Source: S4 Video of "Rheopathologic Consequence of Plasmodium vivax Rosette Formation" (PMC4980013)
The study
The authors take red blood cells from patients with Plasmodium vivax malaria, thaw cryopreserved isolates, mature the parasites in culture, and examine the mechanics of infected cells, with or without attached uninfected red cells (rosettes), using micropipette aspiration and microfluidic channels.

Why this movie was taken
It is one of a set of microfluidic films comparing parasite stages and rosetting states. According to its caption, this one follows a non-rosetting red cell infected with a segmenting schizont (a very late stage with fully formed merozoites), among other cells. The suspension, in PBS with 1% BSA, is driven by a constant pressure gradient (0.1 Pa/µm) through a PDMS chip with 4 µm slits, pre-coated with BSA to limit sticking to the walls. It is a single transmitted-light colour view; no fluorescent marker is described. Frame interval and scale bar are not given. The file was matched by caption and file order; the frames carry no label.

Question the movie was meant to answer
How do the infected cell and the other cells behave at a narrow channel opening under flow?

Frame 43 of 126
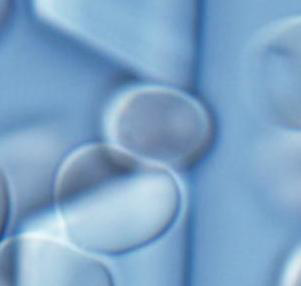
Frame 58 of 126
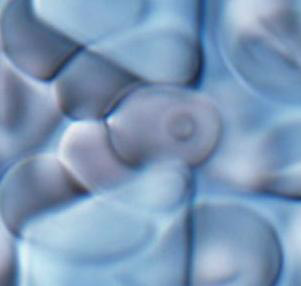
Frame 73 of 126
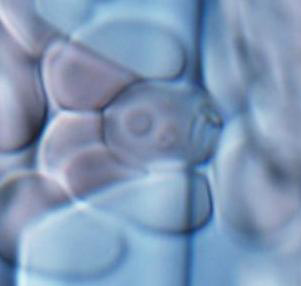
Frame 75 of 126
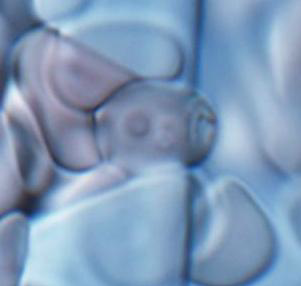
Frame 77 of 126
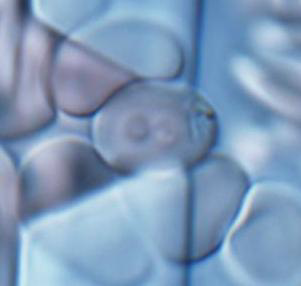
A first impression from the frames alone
Uninfected cells thread a thin gap over or under the pillars. Whole outlines cross the PDMS edge (frames 33, 43, 47, 54, 61, 92, 126), and a dark dome in the funnel continues into a paler, tapered half within the pillar outline. The pale half fits a thinner haemoglobin path, so the disc is probably pressed into a shallow gap. This route is likely narrower in one dimension than the 4 µm slit, so these cells are taking an unplanned and possibly more demanding deformability test. The infected cell is never seen to use it. It also means nominal pressure and transit counts at the slit may not describe what each cell experienced.

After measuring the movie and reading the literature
Blood cells slip under pillars beside blocked slit
In two films where a malaria-infected cell plugs a slit, some other red cells are seen squeezed into a very thin space above or below the plastic pillars and bulging out downstream, so not every cell that passes has gone through the slit being tested.

Some limits come first. No cell was followed without a break from funnel to free flow, the gap was not measured, and the cause of entry cannot be tested because S4 is plugged throughout.

The assay asks whether an infected red cell passes a 4 µm slit. In S4 a segmenting schizont plugs the slit while, according to the caption, others pass the opening. At least some take another route. In 16 consecutive frames (74-89), a cell outline straddles the lower pillar's downstream edge in 12. One front was followed for 6 frames (89-94) as it moved out past that edge; in 92-94 a single outline spans funnel dome, pillar and downstream bulge. At frame 95 a folded cell lies downstream and the gap is refilled; that it is the same cell is inferred. Neighbours indent one another inside the pillar footprint, which cells floating outside the device would not do. Drift is small and pillar faces are stable.

Thickness is only bounded. Domes show a red/green excess of about 0.12; the pale halves show between -0.008 and +0.025 depending on reference, so no excess is detected and about 20% of the dome path is the limit. Frame 43 does not follow the rule. An assumed 90 fL volume suggests about 1 µm or less (inference).

In S5 a held cell straddles the upper pillar edge in 16 of 16 sampled frames: occupancy, not transit. S3 shows none in 16 viewed frames, even while briefly held up, and unblocked S2 shows partial overlaps. Neither supports a simple rule that plugging drives entry.

Corrections to the first reading: the event starts by about frame 2-6. No full passage of the infected cell was seen, but there is one schizont, and whether its edge overlaps the tips is unresolved because zooms suggest it and the edge finder disagrees. A "more demanding deformability test" is untested.

Both figures were opened. Fig 2C shows the overlap uncommented; the passages read do not mention a gap or depth. The point bears on "passing through the channel opening" and on how firmly cells beside the S5 block are known to be bound, not on the micropipette stiffness data.

The nearest opened paper, PMC8585870, uses planned slits between bonded pillars. What is left as new is a side route in this assay. Leaks and thin-slit passage are ordinary; two likely relevant papers could not be opened. This is a real technical caution rather than new biology.

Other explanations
1) Cells wedged against sloped or undercut walls with no through-gap. Probability 0.06. For: fits S2 overlaps and the held S5 cell. Against: in S4 frames 92-94 one outline spans both sides of the pillar.
2) Out-of-focus cells above or below the device. Probability 0.04. For: no haemoglobin excess is measurable in the pale half. Against: sharp outlines in the plane of the funnel cells, mutual indentation.
3) Reflection or refraction at bevelled PDMS. Probability 0.02. For: strong bevel shading upsets the colour measures. Against: no outlines near the tips in bare frames 45-46 or on the S3 upper pillar, 21 of 21 frames; outlines move across a stable pillar.
Within the best explanation, a deliberate low roof is not excluded; the paper passages read describe only 4 µm slits.

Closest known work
Nearest opened: PMC8585870 (passages). Same: red cells, including P. falciparum-infected ones, forced between PDMS pillars bonded to glass. Differs: planned slits and heights; no cells over or under pillars in the passages returned. PMC6990122 (review, passages): cites sub-micrometre splenic-slit channels and P. vivax in narrow constrictions; planned geometries.
Not opened: PMC9284186 and PMC9963977 (abstracts), engineered splenic-type slits. Could not be opened: PMC4337984 (Handayani, likely related chip) and PMC10622898.
Left as new: only the occurrence of this side route in this P. vivax assay. Red cells crossing very thin slits, and leaks in PDMS chips, are ordinary. Searches for bypass or unbonded gaps found no match, which is weak evidence of absence.

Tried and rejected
Brightness OD of the pale half: gave both signs because of bevel shading. R/G ratio: gives an upper limit only; same-period references give zero excess, and frame 43 breaks the pattern. S3 lower-pillar gradient control: spikes without an outline. Automatic edge of the schizont: inconsistent between blocks. Drift and pillar spreading as causes of the moving outlines: rejected. Clogging as cause: dropped to untested, since S3 and S2 do not cleanly support it. Missing tests that cannot be run on these files: gap height, channel depth, cell count by stage, transit time.

